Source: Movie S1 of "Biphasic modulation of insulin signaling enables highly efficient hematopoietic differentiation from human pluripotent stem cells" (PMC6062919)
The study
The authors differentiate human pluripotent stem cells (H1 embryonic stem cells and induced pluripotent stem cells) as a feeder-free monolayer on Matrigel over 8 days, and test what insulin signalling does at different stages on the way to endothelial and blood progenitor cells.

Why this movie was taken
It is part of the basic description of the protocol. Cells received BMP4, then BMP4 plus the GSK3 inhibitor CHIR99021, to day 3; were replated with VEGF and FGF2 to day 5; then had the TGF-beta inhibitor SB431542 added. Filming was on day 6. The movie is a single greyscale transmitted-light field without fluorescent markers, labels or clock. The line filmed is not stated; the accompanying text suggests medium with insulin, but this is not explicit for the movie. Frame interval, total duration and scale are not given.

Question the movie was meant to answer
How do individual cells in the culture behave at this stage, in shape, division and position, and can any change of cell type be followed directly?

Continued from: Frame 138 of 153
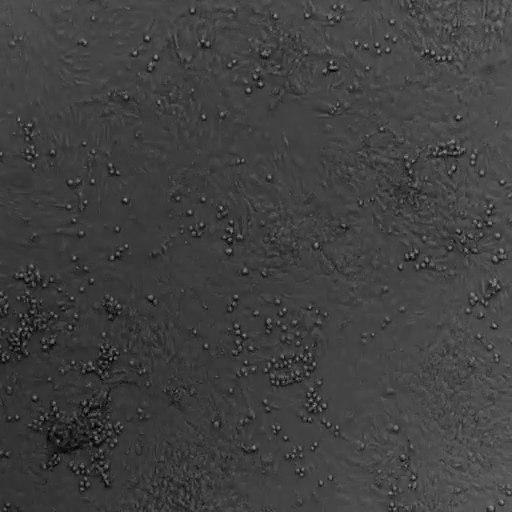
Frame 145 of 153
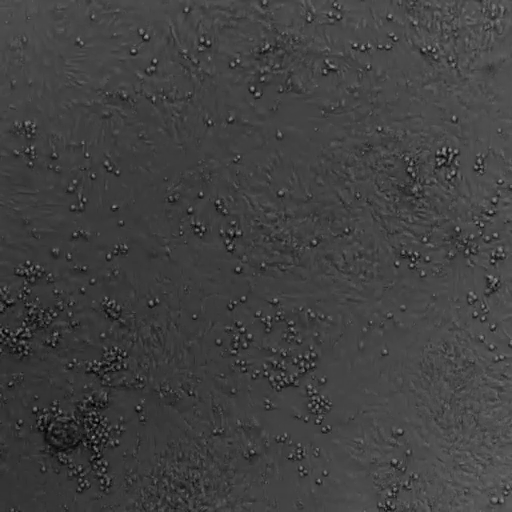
The large aggregate and the sheet around it reorganise, while the free round cells continue to regroup. Cells on the aggregate's dark core move aside or sink in from about frame 141, exposing a rounded, sharply bordered core with round cells packed along its flanks. This probably reflects crawling plus compaction of a thick adherent colony. The earlier covering was therefore reversible. The elongated cells reaching from the aggregate toward the arched cord shorten, and the arch flattens into a low, beaded row, as if a tensed link has retracted; the beads could be emerging or passing cells.

The two daughters between the column and central mass stay round and move farther apart, which suits motile, weakly attached progeny without proving blood identity. Closer to the column, a bright round cell lies above a dim, uneven neighbour that becomes clearer and rounder by frame 145. Both were already separate bodies at frame 138, remnants of the small group seen there before, so this is not evidence of division. The pair above the central patch, and the cell in the upper streams that rounded at frame 93, also stay round.

The far-side upper row draws into a rosette, while the central ring breaks into lobes.

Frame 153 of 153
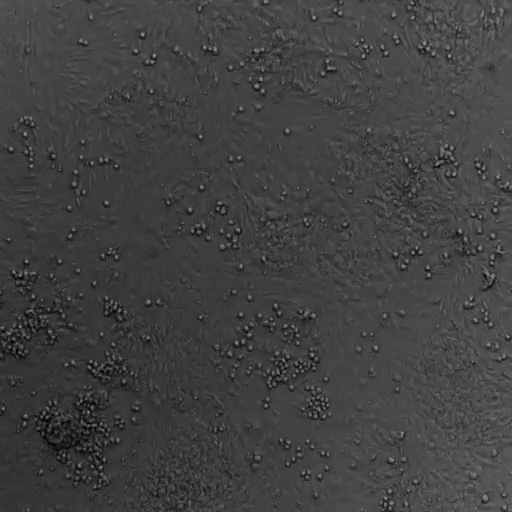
The culture ends with many small round cells exchanging weak contacts on the sheet, clearly more of them than at the start. Over the central streams, the number that can be picked out has more than doubled since frame 1. On the large aggregate, round cells close back over the exposed core from about frame 149, so its sharp border at frame 145 was a passing state rather than lasting compaction. The broad mass joins its neighbour into a band, while the far-side rosette loosens again. The bodies beside the column stay two, as before. The beaded row left by the arched cord mostly disperses or fades, leaving no clear evidence that it released progenitors.

Both daughters from the frame 98 division in the upper sheet are now well apart and still round, so a round cell can leave round progeny for a long time. The cell that replaced a contracted spindle at frame 93 is also still round and has joined another round cell.

Across the movie, migration, weak adhesion, temporary rounding of sheet cells and division of both round and sheet cells are well supported. One flat sheet cell can be followed almost continuously into a lasting round cell. That is the closest the movie comes to endothelial-to-haematopoietic transition, but a two-frame gap and the lack of markers leave it unproven.

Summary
Earlier BMP4 and Wnt activation, then VEGF and FGF2, should produce mesoderm with endothelial and blood potential. Here, an adherent sheet of spindle-shaped and compact cells carries small, round, weakly attached cells with the form of blood progenitors. In a closely related protocol, such cells emerged from endothelial-like cells within 12 hours of VEGF, FGF2 and SB431542, and 40–50% of the floating cells harvested later were CD34+CD43+ (PMC7659123).

These cells mainly crawl, stick briefly and swap partners: two groups part at frame 2 and meet again at about frame 16, form a rosette by frames 27–30 and open into chains by frame 40. The central group is a packed mass at frame 119 and a ring at frame 125.

The number of round cells also rises gradually, mostly between about frames 40 and 115. Over the central streams it more than doubles; over the whole field the countable cells increase by about half, with packed clusters undercounted. Division contributes, since several are seen. Emergence and arrival from outside the field may add to it.

Larger sheet cells round temporarily. One flattens between frames 4 and 5, one beside the column by frame 70, and others re-spread incompletely around frame 119.

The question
Shape and position are clear: most small cells stay round while changing neighbours. A few switch briefly to an elongated or flat form and back (frames 121–130).

Division is seen in both populations, although no furrow is resolved. Round cells become two round bodies at frames 85–87, 97–98, 127–128 and 132–133, and the daughters stay round; those of frame 98 do so to the end. An isolated trio becomes five by frame 119. Sheet cells round, split and flatten again at frames 3–16 and 39–42, and another rounds at frame 123, splits at frame 128 and dims and broadens from frame 134.

Change of cell type is followed almost, but not fully. In the upper streams one slender, flat cell (frame 64) contracts to a refractile oval by frame 80, fades at frames 91–92, and is replaced at the same spot by a round cell at frame 93 that remains round to frame 153 without dividing. This fits endothelial-to-haematopoietic transition, but the gap, the possible arrival of another cell and the lack of markers leave it unproven. Candidates near frames 72, 110, 122 and 126 reversed, faded or could be arriving cells.

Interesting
1. Daughters tend to keep their parent's form: round cells give round cells, and sheet cells return to the sheet. Rounding for only a few frames is therefore a poor sign of emergence, and lasting roundness a better one. I am fairly confident of the pattern from a handful of cases. Nuclear labelling with tracking, plus a RUNX1 reporter and CD43 staining of the tracked cells, would test whether the cell rounding at frame 93 changed identity.

2. Round cells accumulate unevenly. The central streams and large aggregate gain many, while much open sheet stays sparse (frames 1 and 153). Local division, emergence or trapping could explain this. I am confident of the pattern, not its cause. EdU with lineage tracking could separate these. Round cells also often line the central compact patch but leave much of its interior bare (frames 80 and 119), so its cells may offer less adhesion.

3. Clusters persist while their membership changes, and a strand left as one cell crosses from the column at frames 74–76 lasts about ten frames. Brief adhesion may retain progenitors near the sheet without fixing their neighbours. I am confident about exchange, but less so about its function. Mosaic membrane labelling and blocking integrins or cadherins, with cell release measured, would test it.

